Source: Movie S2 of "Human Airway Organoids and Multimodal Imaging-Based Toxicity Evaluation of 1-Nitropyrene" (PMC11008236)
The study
The authors grow organoids from adult stem cells in human lung tissue, differentiate them into airway organoids in 3D or as flat 2D layers, and use them to test the toxicity of the air pollutant 1-nitropyrene with live imaging, fluorescence and mass spectrometry. Native human airway epithelium contains ciliated cells with motile cilia, plus goblet, club and basal cells.

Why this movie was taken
It is part of the basic description of the model, alongside a companion movie of 3D organoids. It shows a 2D airway organoid, made by transferring lung organoids to a transwell membrane and differentiating them. No pollutant treatment is mentioned for this movie. Single panel, label-free transmitted-light greyscale, with no fluorescent marker, taken on a Nikon Eclipse Ti2 inverted microscope. Scale bar 20 µm. Frame interval and duration are not stated, no clock is printed, and many frames are repeats.

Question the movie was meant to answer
Is there ciliary motion in the differentiated 2D airway organoids, and if so, where in the field?

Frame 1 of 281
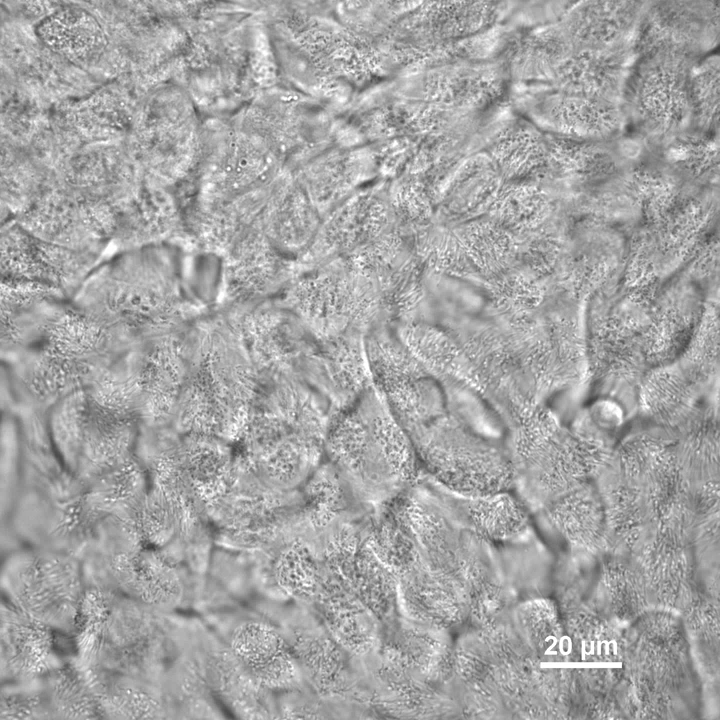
This is a human airway epithelium rebuilt from adult lung stem cells, spread as a flat sheet on a transwell membrane and viewed along its apical-basal axis. In native airway, basal cells renew the sheet, goblet and club cells secrete mucus and protective proteins, and each multiciliated cell carries a couple of hundred motile cilia. Axonemal dynein slides the microtubule doublets of each cilium, using ATP, and the resulting bending, typically around 10 beats per second, drives mucus along the surface. The movie asks whether the differentiated cells have built cilia that actually move, and which cells bear them.

The sheet is confluent, with cells roughly 10–20 µm across packed edge to edge. Many carry dense stippling or short, fine, parallel streaks, as expected for cilia seen end-on or lying obliquely, so multiciliated differentiation is probably widespread. Without a marker, some stippling could instead be microvilli, basal bodies or cytoplasmic granules. Between these patches lie smoother areas, including a bulging profile in the close-up, which may be non-ciliated cells or surfaces at another focal depth. One neighbouring cell contains small refractile droplets, possibly lipid or secretory material. A single frame shows candidate cilia but cannot show beating; that needs texture changing within cells whose borders stay put.

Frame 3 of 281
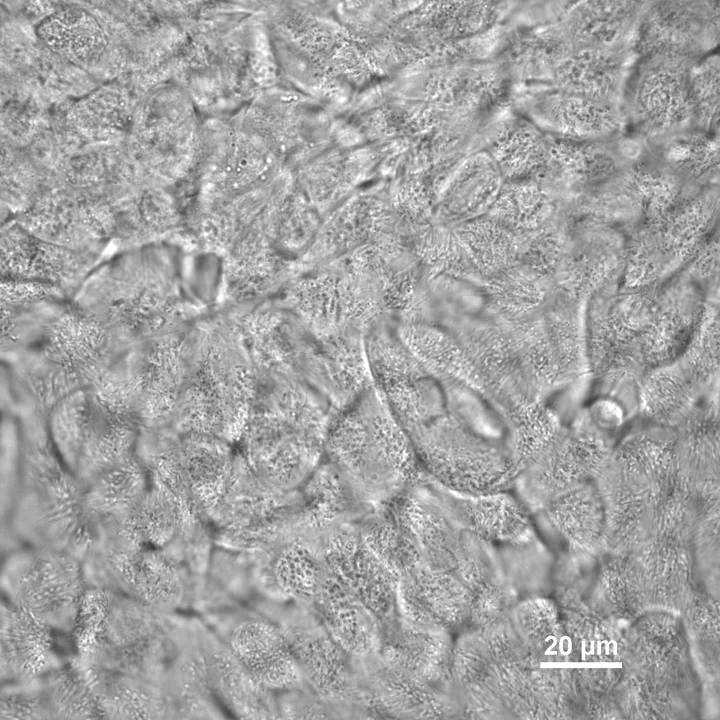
The multiciliated cells now give the first direct sign that their cilia move: the fine texture over many apical surfaces has rearranged while the cells themselves stay put. Below the smooth, angular bulge, the fine strands and stippling have changed pattern, and the same happens in cells scattered across the sheet. The cell borders, the bulge and the refractile droplets hold their positions, so stage drift or a focus shift is unlikely. The droplets probably lie inside their cell, anchored in cytoplasm beneath the moving layer.

The likely cause is dynein-driven bending, which tilts each shaft and changes how it refracts light. Jostling granules or flowing mucus could contribute, but changes confined to stippled patches fit cilia better. Some coarsely stippled cells keep much of their pattern and may show basal bodies or granules instead. One such change shows displacement, not rhythm, so beat frequency and coordination between cells remain unknown.

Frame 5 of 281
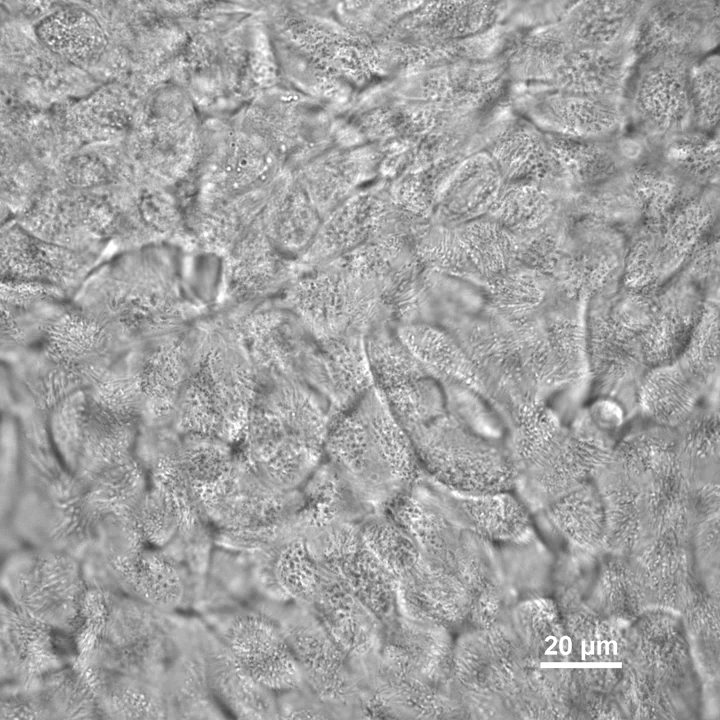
The multiciliated cells are still moving their cilia, and in some the shafts now seem to lie at a different angle. In a rounded cell near the lower edge of the sheet, fine stippling has given way to short streaks splaying toward its margin, and a cell beside the bright round body now shows clearer parallel lines. A cilium seen end-on looks like a dot and a tilted one like a streak, so this switch fits dynein-driven bending better than drifting granules. Borders, droplets and the smooth bulge stay put, so the motion belongs to the apical surface.

Some coarsely stippled cells, including a small round one above the bulge, have also changed pattern, which weakens my earlier suggestion that such cells hold mainly static granules or basal bodies. Neighbouring cells show different textures and directions, so they may be at different beat phases or have differently aligned cilia. The new arrangement appears in a single step, leaving stroke direction and frequency unresolved.

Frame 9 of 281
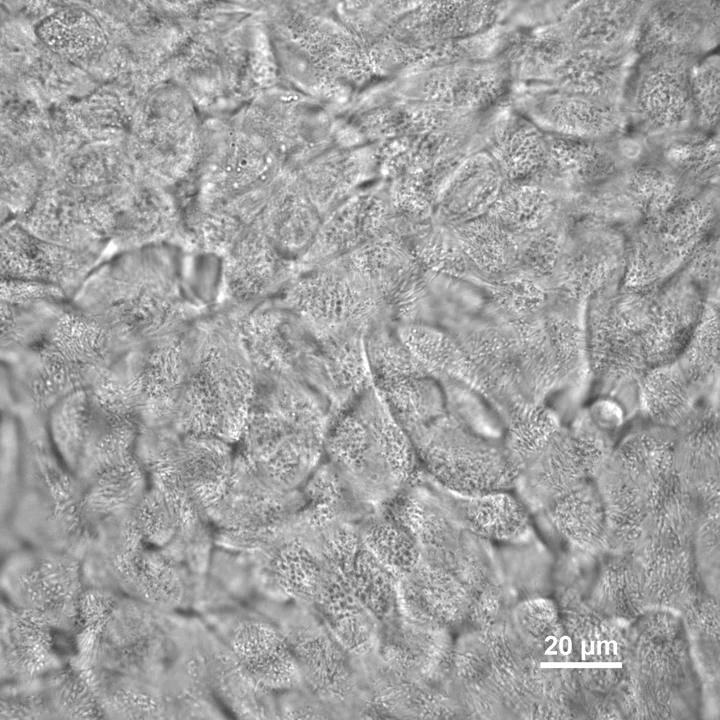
The multiciliated cells now show cilia that swing back as well as out, the first hint of a cycle. In the rounded cell near the lower edge of the sheet, the streaks that had splayed toward its margin have drawn in to compact stippling, and the parallel lines in the cell beside the bright round body have faded. Just below the smooth bulge, another cell's short streaks pass through compact grains before lengthening into wavy strands.

Tilting away and back suits shafts anchored at basal bodies, with dynein activity probably switching between sides of each axoneme. Drifting mucus or granules would less readily restore a pattern in place. The cells do not change together: some gain streaks as others lose them, so there is no sign of a sheet-wide rhythm. The droplet-bearing cell and the bulge still show no such motion. With unknown frame timing, successive views may come from different beats, so frequency remains open.

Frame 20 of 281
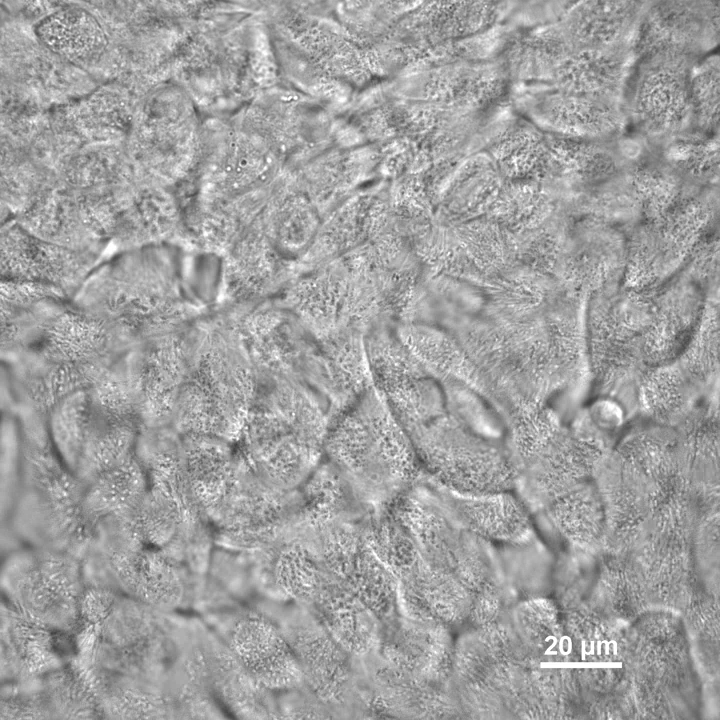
The multiciliated cells are beating rhythmically, and two neighbours already repeat at different rates. In the cell just below the smooth bulge, bunched strands, coarse dark grains and fine, fanned strands follow one another, and the same arrangement comes back about every four distinct views: frame 18 closely resembles frame 11, and frame 20 resembles frame 12. Shafts tethered at basal bodies and bent back and forth by alternating dynein activity would retrace positions this way; drifting mucus or granules would not readily do so.

The cell directly above the bulge keeps different time. Its grains gather into a ring-like outline that is clearest at frame 14, five views after a similar ring at frame 5, then disperse into stippling and begin to regroup by frame 20. Because the two cells repeat at different intervals, repeated footage cannot explain both. No wave is visible passing between them, and the droplets and the bulge remain still. The views may be too sparse to catch every beat, so several fast strokes could hide inside each apparent cycle and the true frequency stays unknown.

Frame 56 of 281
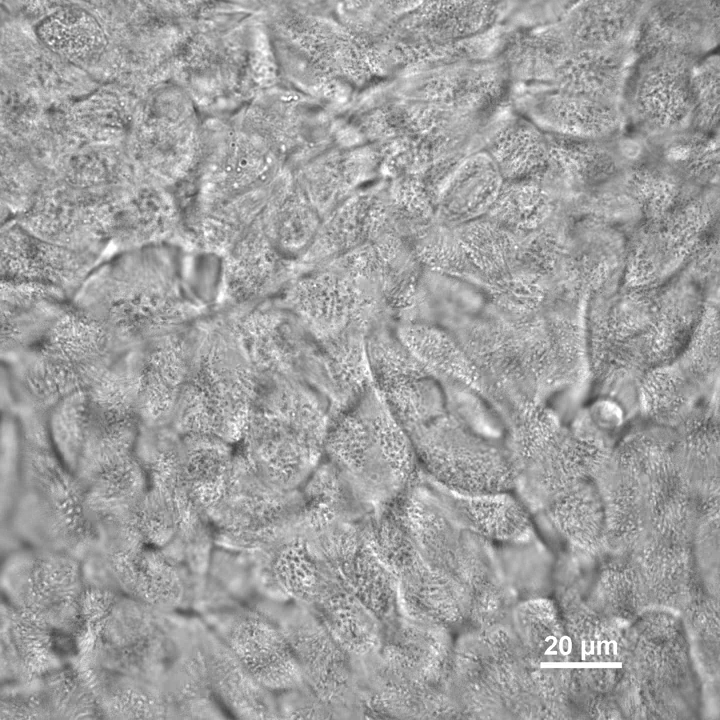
The multiciliated cells keep beating without any visible stop, so their axonemes are probably well supplied with ATP. Just below the smooth bulge, faint wavy strands gather into coarse dark grains and fade again about every four views. The cell above the bulge rebuilds its ring of grains about every five, near frames 23, 32, 41 and 50, and loses it each time between. Both do this within fixed borders, as expected of shafts tethered at basal bodies, and the two different intervals mean that these cells are not locked together.

In the lower middle of the sheet, one cell now shows sharply separated dark grains while a close neighbour shows radiating streaks, so adjacent cells also differ in phase or cilia orientation. The coarse grains are about 1–2 µm across, far wider than a typical 0.25 µm cilium. My earlier one-dot-per-cilium reading therefore does not fit them; each is more likely a cluster of cilia drawn together during the stroke, blurred by focus.

The droplets and bulge stay still, and no travelling wave or carried mucus is evident.

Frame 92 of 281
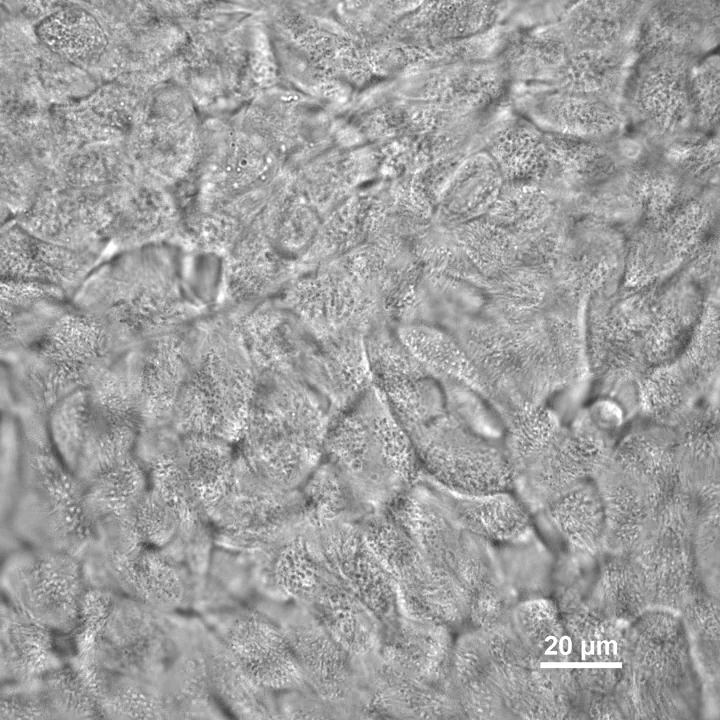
The multiciliated cells keep beating with no sign of tiring, and motile surfaces cover most of the sheet. The cell above the smooth bulge passes repeatedly between a ring of grains and looser clumps, while the cell below it cycles between coarse grains, fainter texture and short dark strands. Near the centre of the sheet, another cell alternates between dark dots and short, aligned streaks, as expected if its tethered cilia tilt and return.

Several surfaces that look steady at a glance are active too. The coarse-grained cell in the lower middle reshuffles its grains at nearly every view, and so does the finely stippled base of the large elongated cell right of centre, so neither is likely to hold only fixed granules. The oval stippled cell at the upper left edge keeps the same overall pattern, but its light and dark spots wax and wane weakly and regularly, about once every fourteen views so far. Its cilia may be out of focus, beat with a small stroke, or beat at a rate that sparse sampling makes look slow.

The truly quiet surfaces are the droplet-bearing cell, the bulge and the smoother body of the elongated cell, which may be non-ciliated. Coordination and frequency remain unresolved.

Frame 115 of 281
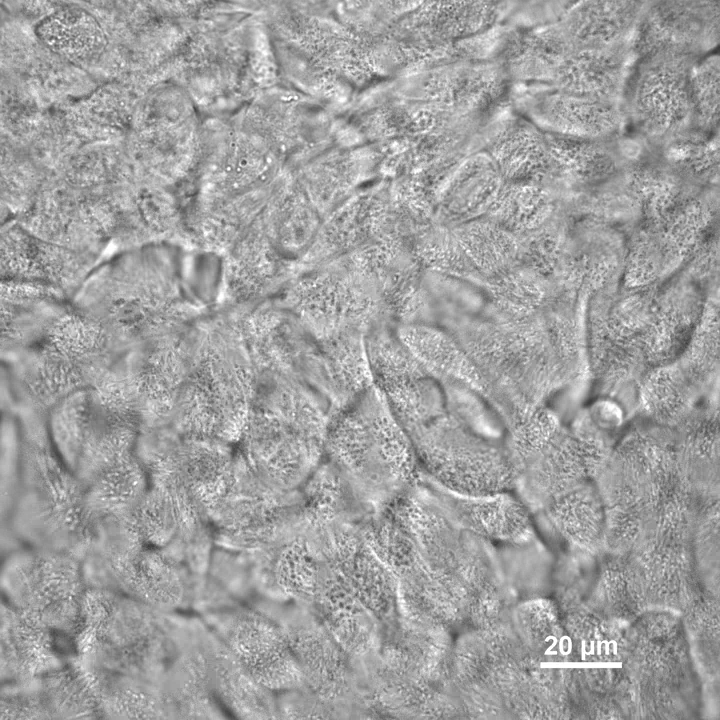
The multiciliated cells keep beating, and two near the smooth bulge pass through their stroke positions on different schedules. The cell below the bulge spreads its short strands into wavy, fanned-out ones, lets them fade, then draws them into coarse dark grains that keep rearranging. The cell above it builds its ring of grains three times, clearest near frames 97, 106 and 115, and disperses it in between. It does not rest between these rings, so its cilia show no pause long enough to see; viewing it only once per apparent cycle could make it look held.

In the lower middle of the sheet, streaks beside the coarse-grained cell have given way to sharp dark grains, and the coarse-grained cell itself keeps changing between views. Both support reading grains as bunched or end-on cilia rather than fixed granules.

The droplet-bearing cell stays nearly fixed, while the upper-left oval cell continues its weak, slow fluctuation. No wave is seen to link neighbouring cells, although views this sparse could miss one.

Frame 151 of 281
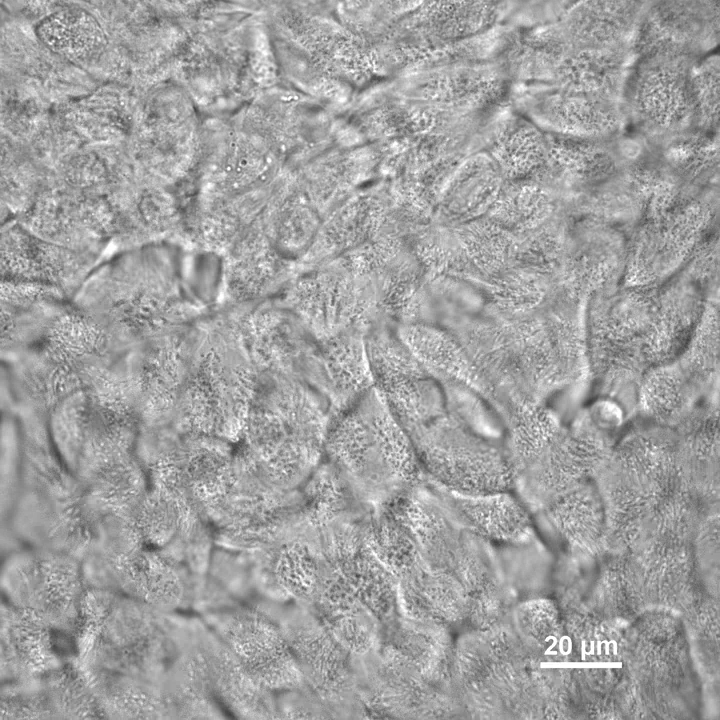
The multiciliated cells keep returning to the same stroke positions, which strengthens the case for cyclic beating. Near the centre of the sheet, a cell whose dark dots had earlier become aligned streaks, then dots again, now shows parallel streaks once more. Shafts tethered at basal bodies and tilted repeatedly along one axis would do this, so its cilia probably share an orientation.

The cell above the smooth bulge loosens its ring into clumps and reforms it four times, about once every five views. Below the bulge, the wavy strands come back about every four, near frames 120, 128, 135, 142 and 149, with coarse grains appearing between them. Each cell therefore keeps its own interval, even though sampling may hide faster beats within it. In the zebrafish nose, frequency maps likewise break into patches, and cilia of one cell beat at similar rates (PMC9940908).

The droplet-bearing cell remains quiet. No visible wave or carried mucus shows that these strokes produce directed transport.

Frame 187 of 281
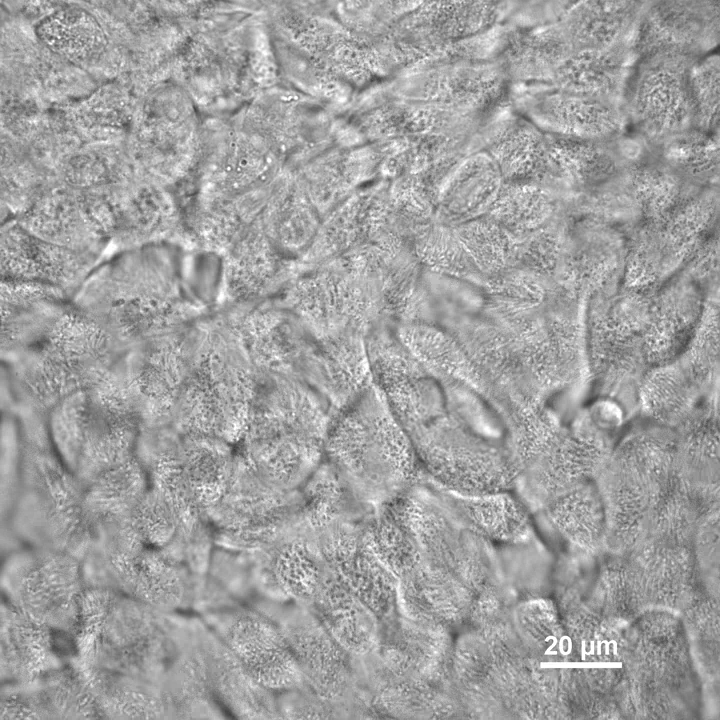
The multiciliated cells are still beating, and three neighbours around the smooth bulge now show three different repeat intervals. Below the bulge, grains loosen and fade, reopen as fanned strands and gather again about every four views. The cell above the bulge blurs and regains its ring about every five, ending as larger, looser clumps. The stippled cell next to it, along the upper edge of the bulge, returns to a similar texture about every three. All are clumped in the latest view, but with such different intervals this is probably a chance coincidence rather than coordination.

Near the centre of the sheet, parallel streaks have shortened toward stippling, while the rounded cell near the lower edge has drawn its streaks back into compact texture, as tilted cilia would if they swung nearer the viewing axis.

The droplet-bearing cell remains quiet and the upper-left oval cell changes only weakly and slowly, so the strength of visible motion still differs from one apical surface to the next.

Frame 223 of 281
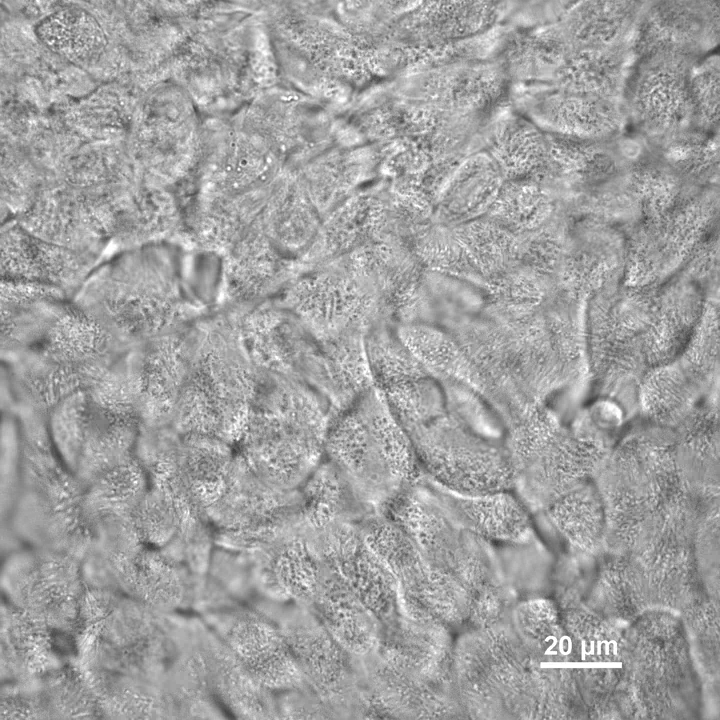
The multiciliated cells keep beating at an undiminished level. The coarse-grained cell in the lower middle of the sheet has exchanged sharply separated dark grains for looser, partly streaked texture, as it does repeatedly, which favours bunched cilia over fixed granules, though focal blur still hides single shafts.

The two cells flanking the smooth bulge again follow different schedules. The upper cell tightens its clumps into a ring and loses it several times, with the ring clear near frames 192, 201, 210 and 221. The lower cell cycles a little faster, about every four views, so its coarse grains sometimes regroup while that ring is blurred and sometimes while it is clear. Near the centre of the sheet, texture alternates between fine stippling and short, dark parallel streaks, as expected if tethered cilia repeatedly tilt along a shared axis.

The droplet-bearing cell remains nearly fixed. Many cells therefore probably run their own dynein-driven cycles, with no visible wave or carried material to indicate coordinated clearance.

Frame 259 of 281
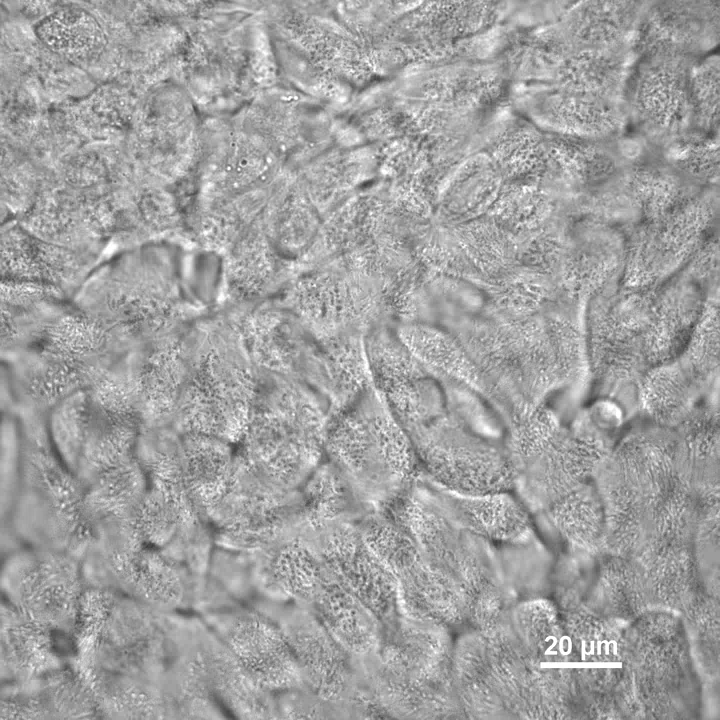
The multiciliated cells are still beating, and one pair of neighbours seems to share a rate. The cell below the smooth bulge gathers coarse dark grains and loosens into finer texture about every four views. The cell just beside it, further from the bulge, moves between stippling and short streaks at nearly the same interval, as it has through the movie so far. Their relative timing wanders only modestly, whereas the timing between the lower cell and the ring cell above the bulge slips freely. Coupling through the shared fluid could explain this, or simply similar intrinsic rates; in the zebrafish nose, cilia synchronize only locally, and some match frequency by coincidence (PMC9940908). My earlier picture of cells running independent cycles may therefore be too simple, although sparse sampling could make different true rates look alike.

The cell above the bulge loses and reforms its ring three times, then ends blurred. In the lower middle of the sheet, sharp dark grains are back after the looser, streaked texture, as expected if bunched cilia returned to an earlier stroke position.

The droplet-bearing cell remains quiet, and no visible carried material demonstrates clearance.

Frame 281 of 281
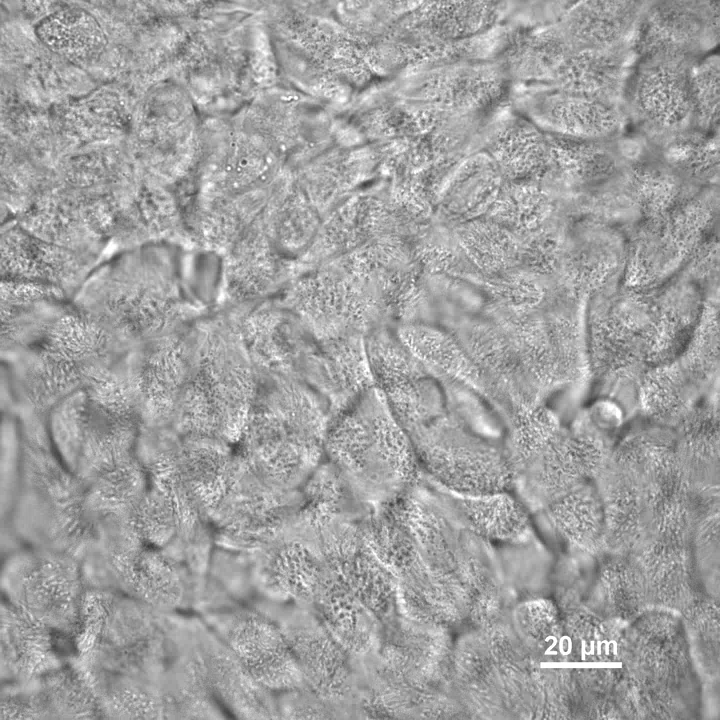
The multiciliated cells are still beating as the movie ends, as actively as earlier. The cell below the smooth bulge loosens its coarse grains, regathers them and ends finer, again returning about every four views, and the streaked cell beside it still repeats at nearly the same interval. Streaks appear beside the lower cell's fading texture here, rather than beside coarse grains, so the two are not tied to one fixed pairing of positions, but their shared rate persists. Weak coupling or similar intrinsic rates both remain possible.

The cell above the bulge loses and rebuilds its ring at its own slower interval and ends as dark clumps. Near the centre of the sheet, parallel streaks have shortened into stippling, as tethered cilia would if they swung back toward the viewing axis.

The droplet-bearing cell and the bulge stay quiet, and the upper-left oval cell keeps its weak, slow fluctuation. The differentiated sheet thus very probably bears motile cilia over most of its surface, with quiet cells or gaps scattered between. Beat frequency, coordination and effective mucus clearance remain unshown.

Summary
This differentiated human airway sheet very probably bears motile cilia over most of its surface. In native airway, axonemal dynein uses ATP to bend each cilium about its basal body, and coordinated strokes move mucus. Fine apical texture rearranges at essentially every new view from frame 3 onward, while cell borders and cytoplasmic droplets stay put. By frame 9, splayed streaks in a rounded cell near the lower edge have drawn back into stippling, as tethered shafts would if they swung out and back. The strongest evidence for beating is regular return: the cell below the smooth bulge regains its pattern about every four distinct views, the cell above it about every five, and a stippled neighbour about every three. A central cell alternates between dots and parallel streaks throughout, suggesting a shared tilt axis. The upper-left oval cell looks nearly fixed but fluctuates weakly, about once per fourteen views. Activity shows no lasting decline to frame 281. The movie holds about 157 distinct views among 281 frames, and elapsed time is unknown.

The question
Yes for motion: ciliary beating is very probably present. Frames 1, 3, 5 and 9 show apical texture changing within fixed borders, and the returns listed above show rhythm. Roughly two thirds to four fifths of the field is active, depending on the cut-off, including cells beside the bulge, near the centre, in the lower middle, near the lower edge and the stippled base of the elongated cell right of centre. The droplet-bearing cell, the bulge, the smooth body of the elongated cell and some featureless areas are quiet. Without a cilia marker, identity rests on texture and motion, and focus may hide some motile cells. True beat frequency cannot be fixed. Isolated bronchial ciliated cells from people without COPD beat near 11 times per second (PMC8469815), so several beats may be folded into each apparent cycle. Stroke direction and mucus clearance also remain undetermined.

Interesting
First, neighbouring cells repeat at different rates, in cell-sized patches, much like frequency patches in the zebrafish nose (PMC9940908). One pair, below and beside the bulge, shares a rate and keeps fairly steady relative timing, so coupling may be local and weak. Confidence in different rates is high; in coupling, low, because sparse sampling can make rates coincide. High-speed video with tracer beads, then basal-foot or planar-polarity protein staining of the same cells, would test this.

Second, grains about 1–2 µm wide recur, sometimes as a ring above the bulge. They exceed a single cilium's width, so cilia may bunch during the stroke or stick together through mucus. Confidence is low, since focal blur could enlarge them. Live cilia labelling with focal stacks, before and after gentle mucus washing, would distinguish these.

Third, stippling that looks still can hide rhythm, as in the upper-left oval cell. Its cilia may be out of focus, beat with small strokes, or beat at a rate that sampling slows; flicker from cilia lying above it is also possible. I am fairly sure the rhythm is real, but not of its source. High-speed motion mapping at several depths, followed by acetylated tubulin and dynein-arm staining, would identify it.

